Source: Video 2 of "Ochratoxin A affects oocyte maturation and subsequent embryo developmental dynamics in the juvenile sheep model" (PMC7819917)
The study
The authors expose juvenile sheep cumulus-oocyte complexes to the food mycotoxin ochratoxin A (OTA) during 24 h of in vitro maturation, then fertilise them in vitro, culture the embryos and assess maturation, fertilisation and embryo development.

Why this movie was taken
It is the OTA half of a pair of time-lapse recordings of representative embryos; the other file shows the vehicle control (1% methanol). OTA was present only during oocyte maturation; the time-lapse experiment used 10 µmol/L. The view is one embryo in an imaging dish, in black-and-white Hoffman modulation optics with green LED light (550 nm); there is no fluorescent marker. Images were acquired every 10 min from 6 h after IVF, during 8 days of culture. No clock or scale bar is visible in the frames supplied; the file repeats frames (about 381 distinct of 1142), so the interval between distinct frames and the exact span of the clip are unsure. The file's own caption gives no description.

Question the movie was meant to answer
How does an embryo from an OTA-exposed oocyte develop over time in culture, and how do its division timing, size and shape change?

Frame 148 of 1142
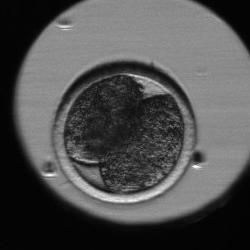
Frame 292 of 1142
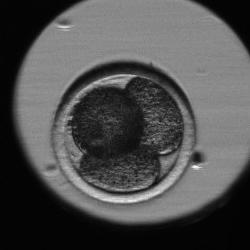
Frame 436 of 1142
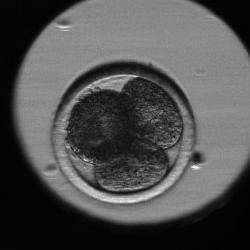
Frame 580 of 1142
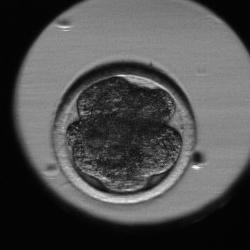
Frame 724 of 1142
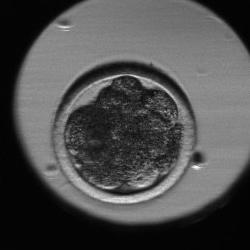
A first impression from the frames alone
About 47 h with no clear division, then cleavage resumes and a blastocyst still forms. Frames 196-457 keep the same arrangement: one dark mass and two paler cells. Overlapping new profiles appear by 489, and more divisions follow by 522-580. Taking 10 min per frame, the pause runs from about 36 to 83 h, when sheep embryos would normally pass the eight-cell stage. Later furrows take about 20 min, so the delay lies in interphase and not in cytokinesis. A pause this long that ends in cavitation looks more like a reversible hold than permanent arrest. Candidates are a DNA-damage checkpoint, poor maternal stores or slow genome activation. A hidden division in the dark stack remains possible, and the paired control also has a quiet spell.

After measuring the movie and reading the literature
Sheep embryo waits two days, then becomes blastocyst
One sheep embryo from a toxin-treated egg stayed at about four cells for some 46 hours, then resumed dividing at nearly the time the one untreated embryo ended its own rest with more cells, which resembles a resting phase already described in cattle.

Nothing in the movies tests why the embryo paused. There is no nuclear, damage or transcription marker, and there is one embryo per arm.

What is seen: the one OTA embryo divides to two cells at 17.7 h of recording and to four at about 30 h, then keeps the same shape for about 46 h. The dark cell splits at frame 463 (77 h), further divisions follow to about frame 571, and it cavitates near frames 859-881 and expands. The observation holds.

The time base is firm. Fig. 6 stamps two collapses of this embryo at 171:03 and 172:53, which fall at about frames 1025 and 1037, giving 10 min per frame. No decoded frames repeat.

A hidden division is unlikely. Two detectors register the cleavages before and after the pause, including those at 463 and 479-487 in the dark stack. Within it, one shows only whole-field flicker and the other one weak peak at 255 at its loosest threshold, with no visible rearrangement. The upper cell has roughly a quarter of the zygote's volume; the fourth cell is inferred.

The control, at about eight cells, is quiet from frame 311 to 479 and resumes at about 80 h. So 2 of 2 embryos restart within about 3 h of each other at different cell numbers. Against reading much into this, the pair is tiny and the control has a second quiet spell at 527-641. Cattle embryos nevertheless behave this way: PMC3348877 reports a lag phase beginning at 4 to 16 cells and ending at about 82-83 h whichever cycle it occupies, and PMC10036495 lists two embryos that lagged 43.8 h after the second division, both becoming blastocysts. The inferred reading, about 60%, is the normal genome-activation lag begun one division early. A toxin-triggered checkpoint or poor oocyte quality remains possible.

The source paper partly reports this: Table 8 gives a later five-cell time in the OTA group, and the text links it to genome activation. The passages read do not describe this hold or a shared restart; Fig. 6 and Online Resources 1, 4 and 5 do not show it. Under stated assumptions, removing this embryo moves the t5 comparison from p=0.026 to p=0.069.

What is left as new is a sheep example of a pause known in cattle. Individual t5 and restart times for all 18 cleaved embryos, with nascent-RNA and damage labelling during the pause, would decide the rest.

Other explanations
1. OTA-induced DNA-damage or oxidative-stress checkpoint that later clears (about 17%). For: group t5 is later with OTA (45.7±18.7 versus 29.2±9.9 h) and more embryos arrest at 2-4 cells at 10 µmol/L. Against: no damage marker; an exit time like the control's is not specifically predicted. Could coexist with the lag phase.
2. Poor juvenile oocyte or maternal stores, unrelated to OTA (about 15%). For: cannot be excluded with one embryo. Against: first cleavage at 17.7 h equals the group mean of 17.8 h.
3. Hidden division in the dark stack (about 6%). For: weak peak at 255; fourth cell not seen directly. Against: divisions at 463 and 479-487 in the same stack are detected; upper cell about one quarter of zygote volume. Nuclear division without cytokinesis is invisible here.
4. Splice, repeats or wrong time base (under 2%). Against: Fig. 6 stamps and unique noise in each decoded frame.

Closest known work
Nearest: PMC3348877 (passages opened), cattle time-lapse. Same: temporary arrest that can begin at 4/5 cells, ends at about 82-83 hpi whichever cycle it occupies, then blastocyst. Also reports lower ICM percentage, more apoptosis and more mixoploidy when it begins at 4/5 cells. Differs: cattle, no toxin. 
PMC10036495 (passages opened), cattle: lag after the second division in two embryos, 43.8 h, both blastocysts; differs in species and treatment. 
PMC4356560 (passages opened): zebu embryos with exactly four cells at 48 hpi as a slow class; no single-embryo timing in what was read. 
PMC9007056 (passages opened): sheep time-lapse; no lag-phase text in the passages read. 
PMC7819917 is the source. 
Left as new: only the sheep, OTA-oocyte example of a four-cell hold with a restart near the control's, one embryo per arm.

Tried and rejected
Repeated frames (period-3 test): negative. Peaks at 395/397 and 413 as divisions: rejected as brightness flicker. Daughter-cell sizing by circles: failed, not used. Looser threshold: adds one weak peak at 255 in the OTA pause and shortens the control's run to 315-463. 
Leave-one-out from Table 8, assuming all seven OTA embryos have a t5, SD is quoted and this embryo's t5 is about 77.2 h: 40.5±13.7 h (n=6) versus 29.2±9.9 h, p=0.069 (Welch 0.11), against p=0.026 with it. Conditional only; arrested embryos may have had no t5, and individual values were not found. 
Searches for sheep lag-phase time-lapse work found none, weak evidence of absence.

